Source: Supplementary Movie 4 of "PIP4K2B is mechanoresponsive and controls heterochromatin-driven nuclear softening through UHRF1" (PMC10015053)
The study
The authors work with hTERT-RPE1 cells, a human epithelial line, and test what the lipid kinase PIP4K2B and the chromatin regulator UHRF1 do in the mechanics of the nucleus and the cell, mainly by silencing them with shRNAs.

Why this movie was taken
It belongs to a 2D motility assay on sparse cells on fibronectin-coated glass. Listed conditions are Sh-Control (empty vector), Sh-UHRF1#1 and Sh-UHRF1#2, one representative field each. The frame count suggests three clips played one after another, probably in that order, with the clock restarting each time; the two frames seen carry no condition label. Grey is transmitted light. Nuclei were stained with NucBlue for tracking; coloured outlines mark tracked nuclei, and the meaning of the individual colours is not stated. Images were taken every 10 min. The printed clock runs from 00:00 to 21:50 and should be read as h:min, although it is labelled 'min'; the methods mention 18 h of imaging. Scale bar 150 µm.

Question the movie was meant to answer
How do cells move over the surface in each condition, and does UHRF1 silencing make any difference?

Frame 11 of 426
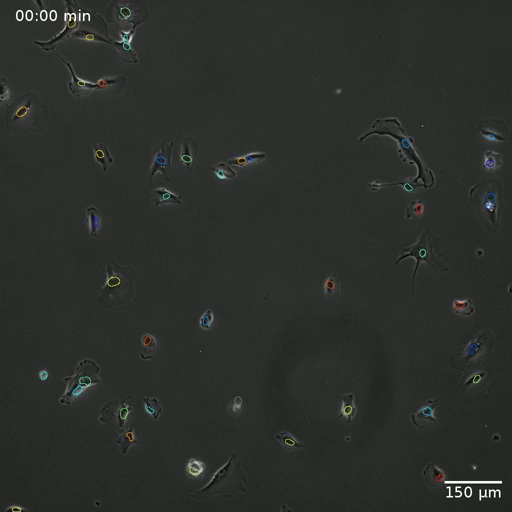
These are hTERT-RPE1 epithelial cells carrying the control vector (the opening card reads sh-Ctrl), plated so sparsely on fibronectin that most must move as individuals. In such cells, integrins grip the fibronectin, actin polymerisation pushes out a flat lamellipodium, and myosin II contraction pulls the nucleus and rear forward as old adhesions release. The nucleus is coupled to this machinery through the LINC complex, so its stiffness and chromatin state can feed back on cell mechanics. UHRF1 helps maintain DNA methylation and repressive chromatin; the experiment asks whether losing it alters crawling. The NucBlue-stained nuclei serve as position markers, not readouts of UHRF1.

At time zero the population is attached but varied in shape. One large cell, roughly 200 µm long, spreads a broad, curved edge at one end and narrows behind its nucleus, suggesting front-rear polarity. Its neighbour has a thin process ending in a small swelling, probably an unretracted tail. A star-shaped cell extends several arms, with no single clear front. Many others are compact, around 50 µm, and a few are rounded and bright, which could mean mitosis, weak attachment or death. Small groups touch, so contacts may steer some cells. One frame cannot show speed or direction, but these cells set the baseline for the silenced ones.

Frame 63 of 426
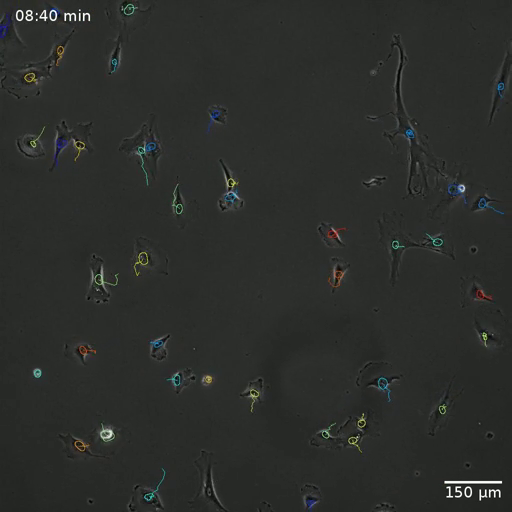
The control cells are crawling, but not equally well: most turn adhesion and contraction into net movement, at a median of about 19 µm per hour, while some only change shape. A compact cell near the large elongated one moves steadily about 230 µm away, as a stable front allows, while the next cell ends only some 30-40 µm from its start. Another extends a broad lamella while its nucleus hardly moves, then at 5:30-5:40 shortens abruptly, its nucleus leaping some 45 µm in one 10 min step. Its rear adhesions probably gave way under stored tension. It then meets a broad, slow cell; the two nuclei separate afterwards, so the contact is temporary.

Releasing the rear can also mean breaking it. The neighbour's thin tail fades between 1:10 and 2:10 as the cell moves off, and its terminal swelling stays behind as a nucleus-free fragment that keeps changing shape. The large cell corrects my reading of polarity: it stretches to about 400 µm while its nucleus shifts only some 30 µm, probably because opposing protrusions pull against adhesions that fail to release.

Cells also divide: one rounds by 1:10-1:30, cleaves at 1:50 and leaves two flattening daughters by 2:40, and another follows at 3:20-4:00. Two small round cells hardly move for over seven hours, so they are not in normal mitosis and are probably poorly attached or dying.

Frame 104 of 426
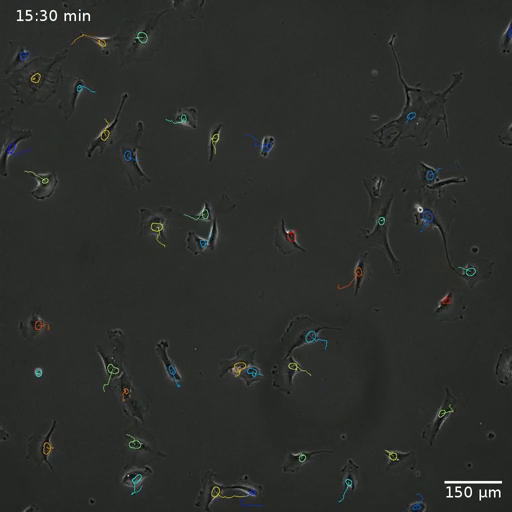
Movement in the control cells comes in bursts: a cell travels while one front dominates and stalls when adhesion or neighbours disrupt it. One cell below the broad, slow cell exceeds roughly 100 µm/h between 9:50 and 11:00, then nearly stops after 12:00 as it meets others. Contact may have inhibited its protrusion.

The large cell does not retrieve its lower arm but loses it. The connection thins to a thread around 11:00-12:40 and is gone by about 14:00, leaving an arm-shaped piece of some 150 µm, without a tracked nucleus, that goes on changing shape. The cell spreads sideways, yet its nucleus shifts only about 40-50 µm. That supports a tug-of-war: losing one anchor, with the opposite thin process still attached, redistributes the cell without committing it to a direction.

An elongated cell rounds at 12:30, cleaves by about 13:00 and re-flattens with separate nuclear outlines by 13:30. A neighbour is different: round since 5:50, it flattens at 12:20-12:30 as one spread body holding two small nuclear outlines. After more than six hours rounded, that probably means a delayed mitosis whose cytokinesis failed. One of the two small round cells remains fixed; a crawling neighbour reaches the other and probably carries it, fitting weak attachment.

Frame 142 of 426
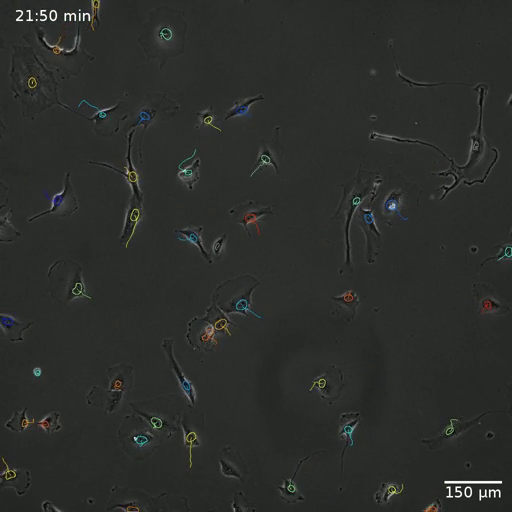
The large cell finally turns its tug-of-war into travel. Between 15:30 and 17:40 its broad lamella collapses, and the nucleus ends about 185 µm from its start, while two drawn-out processes keep their tips nearly fixed. Contraction probably outpulled some adhesions, but others still failed to release, so tail detachment remains its weak step. By the end its new front reaches the arm-shaped piece it had left behind.

Cells with one dominant front move better. A fan-shaped cell, its nucleus behind a wide curved lamellipodium, crawls almost straight for about 200 µm before joining a small cluster. Another leaves a neighbouring pair and covers a similar distance, roughly 33 µm/h, possibly turned outward by contact.

Division continues: a spread cell is round at 19:40, cleaves by 20:20, and two small spread cells with separate nuclei occupy its place by 21:50. One round cell remains stuck, while the other shifts back and forth with its neighbour, strengthening the carrying interpretation. The control clip thus ends with motility uneven but general: over the whole clip the median nucleus moves about 22 µm in an hour and 72 µm in four, roughly a quarter of the hourly moves exceed 30 µm, and almost no tracked nucleus stays within 40 µm of where it began.

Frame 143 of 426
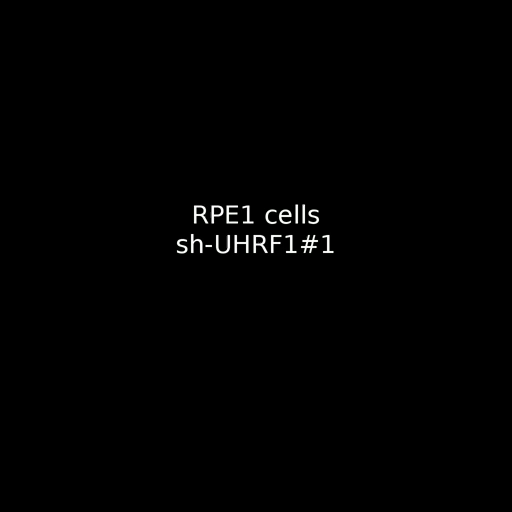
No cells are visible here: a title card closes the sh-Ctrl clip and names the next condition, RPE1 cells expressing sh-UHRF1#1. The first clip, with its vigorous bursts, stalls, failed tail release and divisions, becomes the baseline. The next cells are a separate population, so any difference will not be a change over time in the cells already followed.

In other work, UHRF1 binds hemimethylated DNA and methylated histone H3K9 [PMC4822050] and helps recruit DNMT1 after replication [PMC5643148]. Silencing it should let DNA methylation fade over successive divisions and could loosen heterochromatin. A softer nucleus might then change how force passes through the LINC complex to actin and adhesions, though altered gene expression could also affect crawling; in hepatocellular carcinoma cells, losing UHRF1 increased migration through an epithelial-mesenchymal transition [PMC5459852]. On open, flat glass the nucleus need not squeeze through gaps, so an effect on speed would probably reflect adhesion, contractility or polarity more than nuclear deformability. A nuclear link to adhesion is plausible: depleting the LINC protein SUN1 left cells able to attach but impaired adhesion maturation and traction [PMC9157646].

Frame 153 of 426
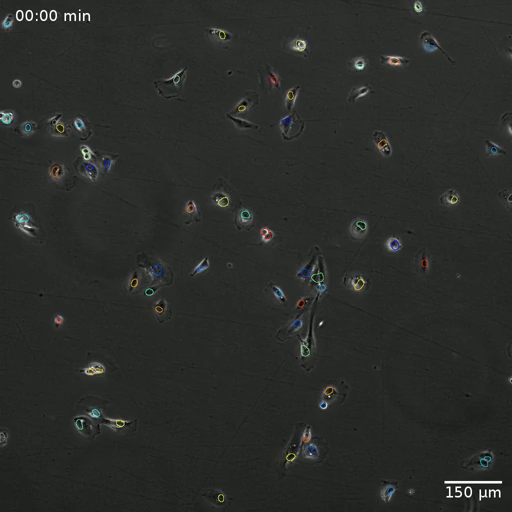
Cells expressing sh-UHRF1#1 still attach to fibronectin, spread and polarise, so silencing has not abolished the basic machinery of integrin adhesion and actin protrusion. How much UHRF1 remains cannot be seen here. One cell has a broad, curved lamellipodium with its nucleus set toward the opposite side, as in a crawling cell. Another, nearly 200 µm long, has its nucleus near a spread end and a long, narrow process reaching back to a cluster, probably a tail still held by adhesions.

As in the control, shapes vary: many cells are compact, several touch neighbours, and a few are rounded and bright. There are more tracked nuclei here than in the control field, about 43 against 29, so contacts will be somewhat commoner. One round cell has a pale skirt around it, so it may still be spreading. A spread cell carries two adjoining nuclear outlines, which could mean recent division, a binucleate cell or a lobed nucleus split by tracking. This starting snapshot shows no obvious defect in spreading, but says nothing yet about speed or persistence.

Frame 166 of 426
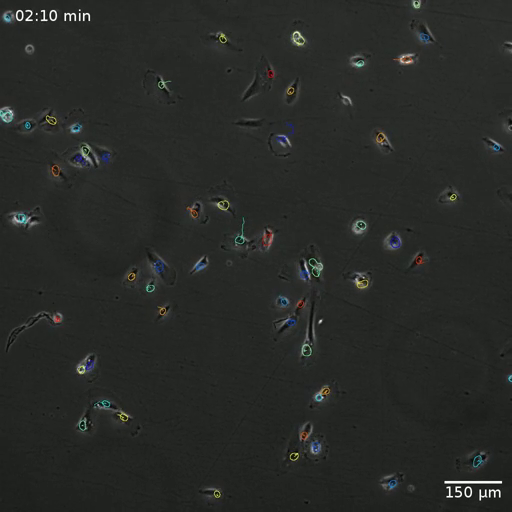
The sh-UHRF1#1 cells crawl, but most hardly leave their places: over these two hours the median nucleus moves about 8 µm in an hour, against 18 µm at the start of the control clip. The cells that travel are the exceptions. A cell with a broad lamellipodium ahead of its nucleus moves about 65 µm (roughly 30 µm/h) until its front meets a neighbour, which has itself gone from compact and bright to flattened. Another shifts its curved lamella from one flank to the opposite one as its nucleus moves about 45 µm, so its actin front is probably being re-established rather than lost.

Rear release varies. One cell reels in its thin tail and advances about 30 µm, while the 200 µm cell keeps its process and its nucleus stays put. An elongated cell without a tracked nucleus contracts to a small ball within 20 min and re-extends, probably detachment and recoil rather than mitosis.

The spread cell's paired outlines have become one, favouring a tracking split of a single nucleus. The long, wavy strand touching a small round cell drifted in, so it is not a protrusion. Two hours already suggest slower crawling in this field.

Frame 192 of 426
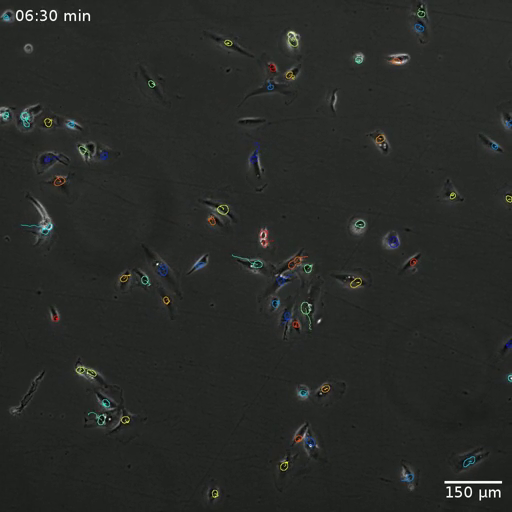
The sh-UHRF1#1 cells can polarise and turn, but only a few do so productively; the median nucleus still moves only about 8 µm in an hour. The long cell shows that adhesion at one end can pull the whole cell. Its nucleus travels about 110 µm along the process toward the cluster, mostly after 2:50 (near 30 µm/h), while the cell shortens. What I called a retained tail therefore served as the leading arm, or became it when polarity reversed.

Direction remains changeable. A cell with a curved lamella first extends it sideways, then loses its narrow tail and builds a front at a new angle between 5:00 and 6:30, probably as Rac-driven actin assembly shifts. Its nucleus ends about 90 µm away. Another nearly stalls around 4:20, then turns toward the cluster at roughly 40-45 µm/h.

A neighbour rounds again by 3:40 and appears as two adjoining bright bodies by 6:30. It already looked two-lobed and bright in the first hour, so this could be a division or simply a poorly attached, lobed cell. These movers reach control speeds, so the crawling machinery works; what differs is how few cells use it.

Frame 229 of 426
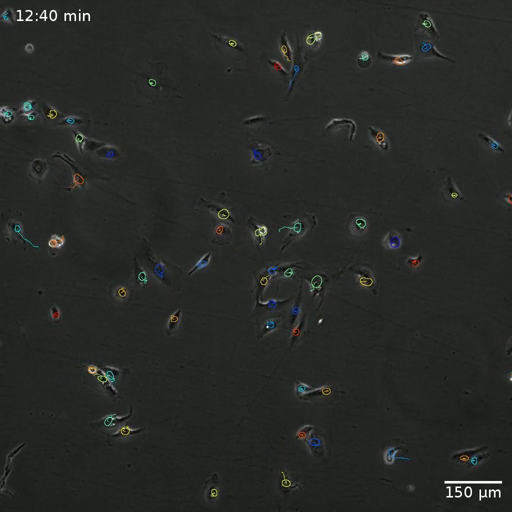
The sh-UHRF1#1 cells keep remodelling their fronts, but little of that work becomes net travel: the median nucleus moves about 6 µm in an hour, close to the few micrometres that stationary cells appear to shift. One elongated cell above the central cluster moves about 50 µm toward it by 8:30, then goes back at roughly 60 µm/h between 9:40 and 10:40 and stops as a broad, spread cell. Its front probably collapsed and re-formed at the other end. Another cell draws in a curved lamella, becomes almost circular by about 8:30 and stays so: adhesion persists without one dominant front.

Contact redirects others. In the upper group, a cell with two sideways arms turns nearly a right angle between 9:40 and 11:40 and lies parallel to its neighbours.

The two adjoining bright bodies stay bright and together through 12:40, so no completed division is seen. The spread cell that crawls away beside them from about 10:40 is the neighbour that had earlier turned toward the cluster, not a daughter. Reversals and stalls also occurred in the control; here they leave most cells almost where they were.

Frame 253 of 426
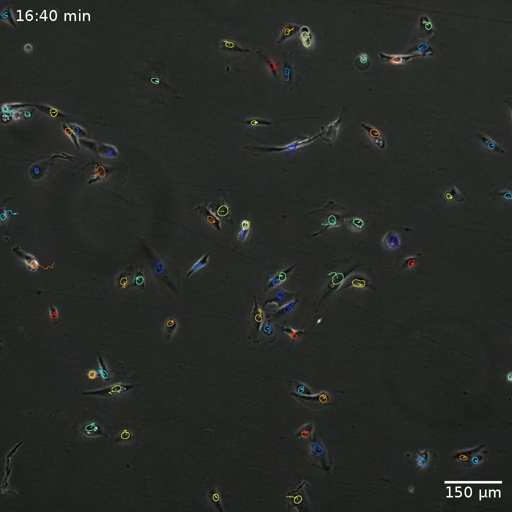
A minority of sh-UHRF1#1 cells are exchanging partners: contacts here are temporary, and fronts can rebuild after stalls. A compact, multi-angled cell below the upper group stretches to roughly 200 µm, its nucleus advancing about 70 µm between 14:00 and 16:00 (near 35 µm/h), so loss of polarity is reversible. By 16:40 it touches a mobile crescent, the same body without a tracked nucleus that recoiled and re-extended near the start; it is either an untracked cell or a cytoplasmic fragment.

A cell on the central cluster's edge slides past its neighbours, covering most of its roughly 100 µm between 14:00 and 15:20. In a trio, one cell pulls away and elongates while its former partner rounds at 14:40 and re-spreads by 15:20 with one nucleus. That suggests recoil after losing an anchor, rather than division. The pair beneath also separates, whereas two other cells converge beside a broad cell whose nucleus hardly shifts.

Such bursts resemble the control's, but they are rare: about 3% of hourly nuclear moves exceed 30 µm, against a quarter in the control, and the median is only 6 µm.

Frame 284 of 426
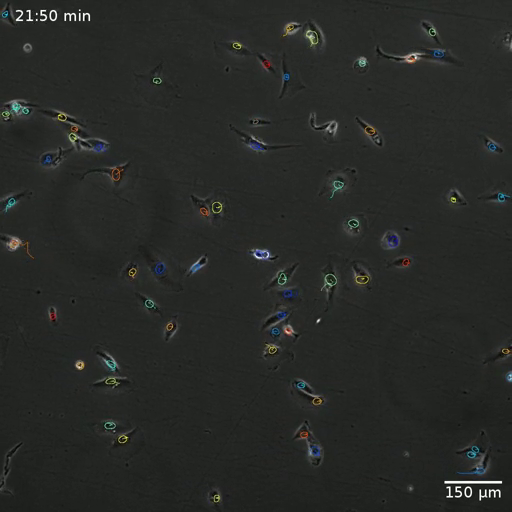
Adhesion at the trailing end limits one sh-UHRF1#1 cell's travel. The elongated cell touching the crescent moves away from it, its nucleus advancing about 85 µm by 18:20 (roughly 50 µm/h), while the process between them stretches thin. By 19:20 the link has let go and the cell has shortened from some 260 to 150 µm. It then hardly advances: probably the stretched tail recoiled and left two opposing ends with no dominant front. The crescent keeps changing shape without a tracked nucleus; it could be a fragment or an untracked cell.

Contacts continue to loosen. One cell leaves its partner, covers about 75 µm by 20:10 and then stalls; another leaves its neighbour and travels some 90 µm, and an edge cell drifts out of the central cluster. Broad, flat cells stay put, probably held by extensive adhesion.

The clip ends with clearly less migration than the control: over the whole clip the median nucleus moves about 7 µm in an hour and 17 µm in four, against 22 and 72 µm, and some 40% of the tracked nuclei never leave a 40 µm range. Crowding does not explain it, because well-separated cells here are just as slow.

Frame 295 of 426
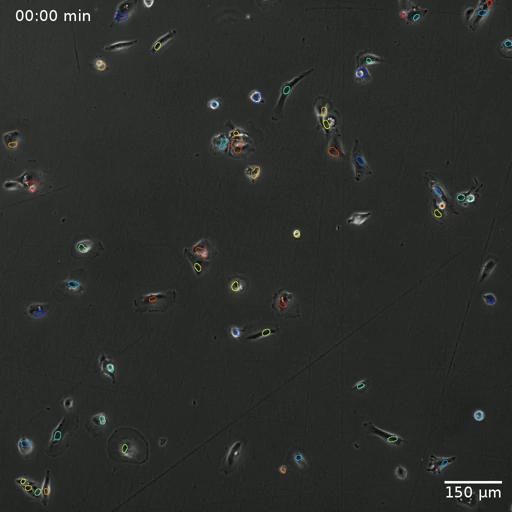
These are new cells, named sh-UHRF1#2 by the card just before, so nothing here continues the cells followed earlier. A second hairpin targets a different sequence of the same mRNA: if these cells are also slow, the motility change would more likely come from losing UHRF1 than from an off-target effect.

These cells also adhere and spread, but to very different degrees. One has flattened into a nearly circular disc about 105 µm wide with its nucleus near the middle, as expected when actin pushes outward all round and no front dominates. Another is stretched to roughly 165 µm, nucleus mid-length, so its axis is set but its direction is not. Several small, bright, round cells are probably still spreading, weakly attached, dividing or dying; later behaviour should separate these.

Small groups already touch, so contact may steer some cells. Several spread cells carry no nuclear outline, so the tracks sample only part of the population. This starting range of shapes overlaps that of the earlier clips and cannot reveal speed.

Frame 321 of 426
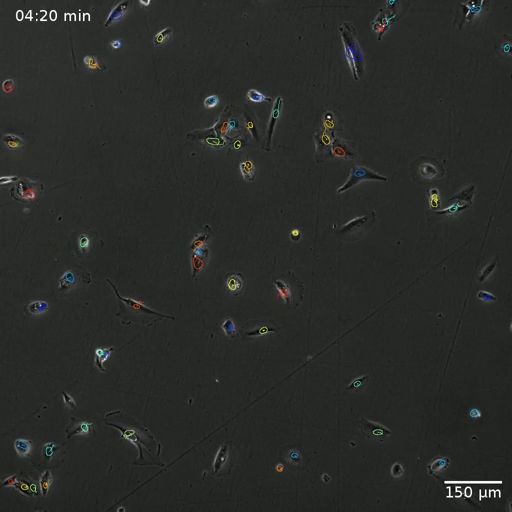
Several sh-UHRF1#2 cells build opposing or single fronts, yet the population hardly moves: the median nucleus shifts about 8 µm in an hour, as in the first hairpin and less than half the control's start. The disc-shaped cell breaks symmetry stepwise. A notch appears in one flank by about 1:20, that side pulls in, and by 2:50-3:30 the cell is a fan, with one broad convex lamella on the far side and a concave, bright rear beside the nucleus. Contraction has probably cleared the rear while actin assembly persists at the front, but the nucleus ends only some 35-40 µm away. Another cell stretches to roughly 200 µm with similarly little travel.

The 165 µm cell does resolve its direction. Its lower end advances while its nucleus comes to lie near the upper end, which lets go around 3:20-3:50; probably contraction then released the rear adhesions.

Contacts are brief: two cells joined by a thin bridge separate by 2:50, and another leaves its group and becomes a rounded, skirted disc. A compact, bright cell flattens within 90 min, but the smallest round cell stays put, so it is not in normal mitosis and is probably weakly attached or dying.

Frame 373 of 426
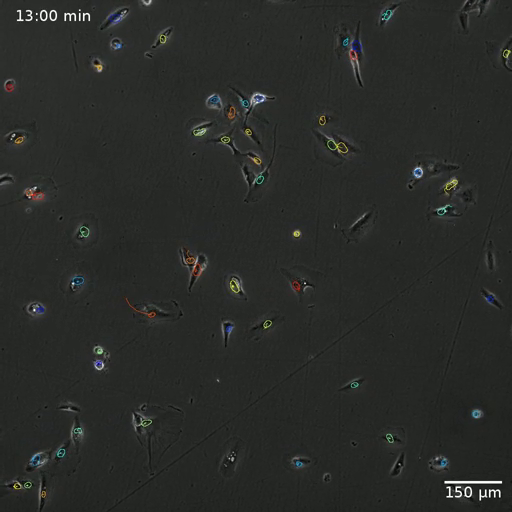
Committing to one front moves a few sh-UHRF1#2 cells well, but they stand out against a nearly still population, whose median nucleus moves about 6 µm in an hour. The cell with three blunt corners draws in its side arm by 5:50, becomes a narrow rod and crawls at 20-30 µm/h. By 8:40 its thin leading process has reached a skirted, spread cell. The nucleus follows and then halts after 11:30, about 155 µm from its start, while the cell body becomes compact and bright. Contact probably blocked its front, though pulling through that contact may first have drawn it in.

A spindle-shaped cell glides some 180 µm along the cluster's flank, slowing from about 33 to 10 µm/h while a long, thin tail stretches behind it, so incomplete rear release is a likely brake. The roughly 200 µm cell drifts one way, then reverses after 11:30 at nearly 50 µm/h, its tug-of-war briefly won. The former disc keeps a broad lamella but its nucleus averages only about 6 µm/h, so protrusion alone does not carry it.

The smallest round cell remains stuck. Bursts as in the control still occur, but only about 2% of hourly moves exceed 30 µm.

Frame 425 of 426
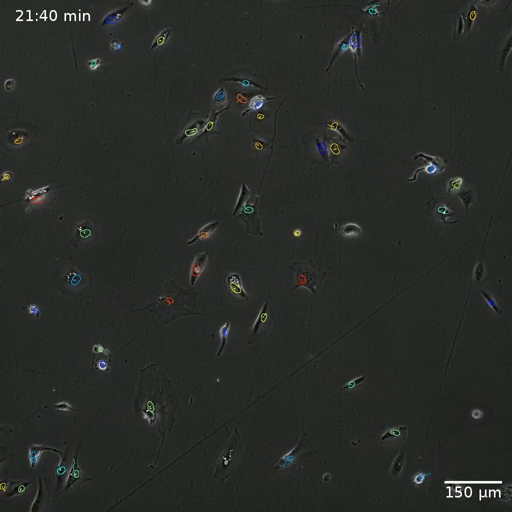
The sh-UHRF1#2 cells end the clip still remodelling but scarcely travelling, and incomplete rear release and competing fronts hold many of the movers back. The cell travelling past the cluster continues at only about 10 µm/h, behind a wedge-shaped front, while its tail lengthens from roughly 130 to 260 µm. The tail tip has probably stayed anchored, so the cell stretches its membrane instead of freeing its rear.

The cell that had reversed in a burst slows to under 10 µm/h and by 18:50 spreads into several arms, so its tug-of-war has returned. The former disc now extends one lamella more than 100 µm ahead of its nucleus, although the nucleus has moved only about 40 µm since 13:00 and some 115 µm since the start.

One partner slides past the other and separates, covering about 75 µm. An untracked elongated cell shortens and rounds between 20:10 and 21:40, either entering mitosis or detaching. The smallest round cell remains stuck.

Over the whole clip the median nucleus moves about 7 µm in an hour and 15 µm in four, against 22 and 72 µm in the control, and half of the tracked nuclei stay within 40 µm. Both hairpins thus give slow cells, which favours loss of UHRF1 over an off-target effect as the cause.

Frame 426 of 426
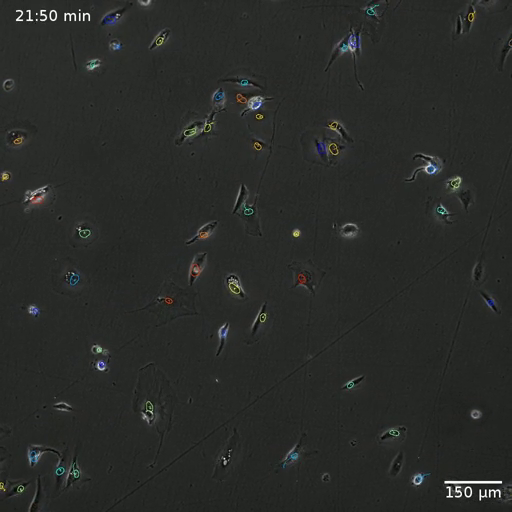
The sh-UHRF1#2 cells do not visibly change in this last 10 min step. Even a cell crawling at 30 µm/h would cover only about 5 µm, and the whole field, debris included, shifts together by a few micrometres, so that displacement is not migration.

Shapes persist too: the former disc keeps its long lamella ahead of the nucleus and a thin process behind, and the several-armed cell still has no dominant front. Their adhesions and actin arrays are probably turning over while overall shape stays balanced, since in these clips polarity has usually taken an hour or more to rebuild.

The untracked cell that had rounded is still a single oval body, so the clip ends before showing whether it divides, re-spreads or detaches. The smallest round cell remains stuck. One step adds nothing by itself, but it leaves standing the slow migration measured over the hours before.

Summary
HTERT-RPE1 cells crawl on fibronectin by pushing out an actin-based front, gripping through integrins and contracting to pull the nucleus and rear along. In the control clip this works in most cells: the median nucleus moves about 22 µm in an hour and 72 µm in four hours, in bursts that can exceed 100 µm/h. The large control cell stretched to about 400 µm with little travel, lost one arm as a nucleus-free piece by about 14:00, and moved when its lamella collapsed at 15:30-17:40. Control cells divided, for example at 1:50, 13:00 and 20:20.

The sh-UHRF1#1 cells attach, spread and ruffle, but most stay near their places: medians of about 7 µm in an hour and 17 µm in four. A few did travel; one nucleus moved about 110 µm by 6:30 and another cell reversed at 9:40-10:40.

The sh-UHRF1#2 cells are as slow, at about 7 and 15 µm. A disc-shaped cell became a single-fronted fan between 1:20 and 3:30, yet its nucleus moved only some 115 µm in 21:50. Another cell's tail grew to about 260 µm.

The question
The movie answers the question for these fields: silencing UHRF1 goes with much slower migration. Title cards name all three conditions. Two-hour displacement is about 41 µm in the control (45 tracks) and 12 and 11 µm with the two hairpins (60 and 52 tracks), roughly a 3.5-fold drop. About 24% of hourly moves exceed 30 µm in the control, against 4% and 2%. Some 40-50% of silenced nuclei stay within 40 µm, against 4% of control nuclei. The difference is present from the first hours (frames 11-142 against 153-284 and 295-426). It also appears in the cell shapes without using the nuclear outlines, and well-separated silenced cells are just as slow, so crowding does not explain it. A second sh-Ctrl field and the DMSO field from the same study relocate about as fast as this control.

Adhesion, polarisation and bursts survive, so the machinery is present but seldom converted into travel. Limits remain: there is one field per condition, some tracks are fragments of the same cell, and the slow speeds include a few µm of apparent motion. The movie does not show the knockdown or the mechanism. Replicate fields and a rescue would settle the cause.

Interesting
1. Silenced cells protrude without translocating. Many keep lamellae and change shape while the nucleus hardly shifts, so the block may lie in force transmission, adhesion maturation or holding one front rather than in actin assembly. In other cells, depleting the LINC protein SUN1 left attachment intact but impaired adhesion maturation and traction [PMC9157646]. I am fairly sure of the pattern and unsure of the cause. Traction force microscopy and paxillin imaging, with UHRF1 re-expression, would test it.

2. Cells leave living pieces behind. In the control, a tail swelling (frames 18-24) and a large arm (about frames 89-95) separate from their cells and keep changing shape without a tracked nucleus. The crescent in the sh-UHRF1#1 clip may be similar, but it is present from the start, so its origin was not seen. Its raw NucBlue signal and a membrane label would decide.

3. One control cell stayed round from 5:50 to about 12:20, then flattened as one body with two small nuclear outlines. This suggests a stalled mitosis with failed cytokinesis, possibly from dye and illumination stress. I have moderate confidence in the event and little in the cause. Histone and tubulin labels, with and without NucBlue, would test it.

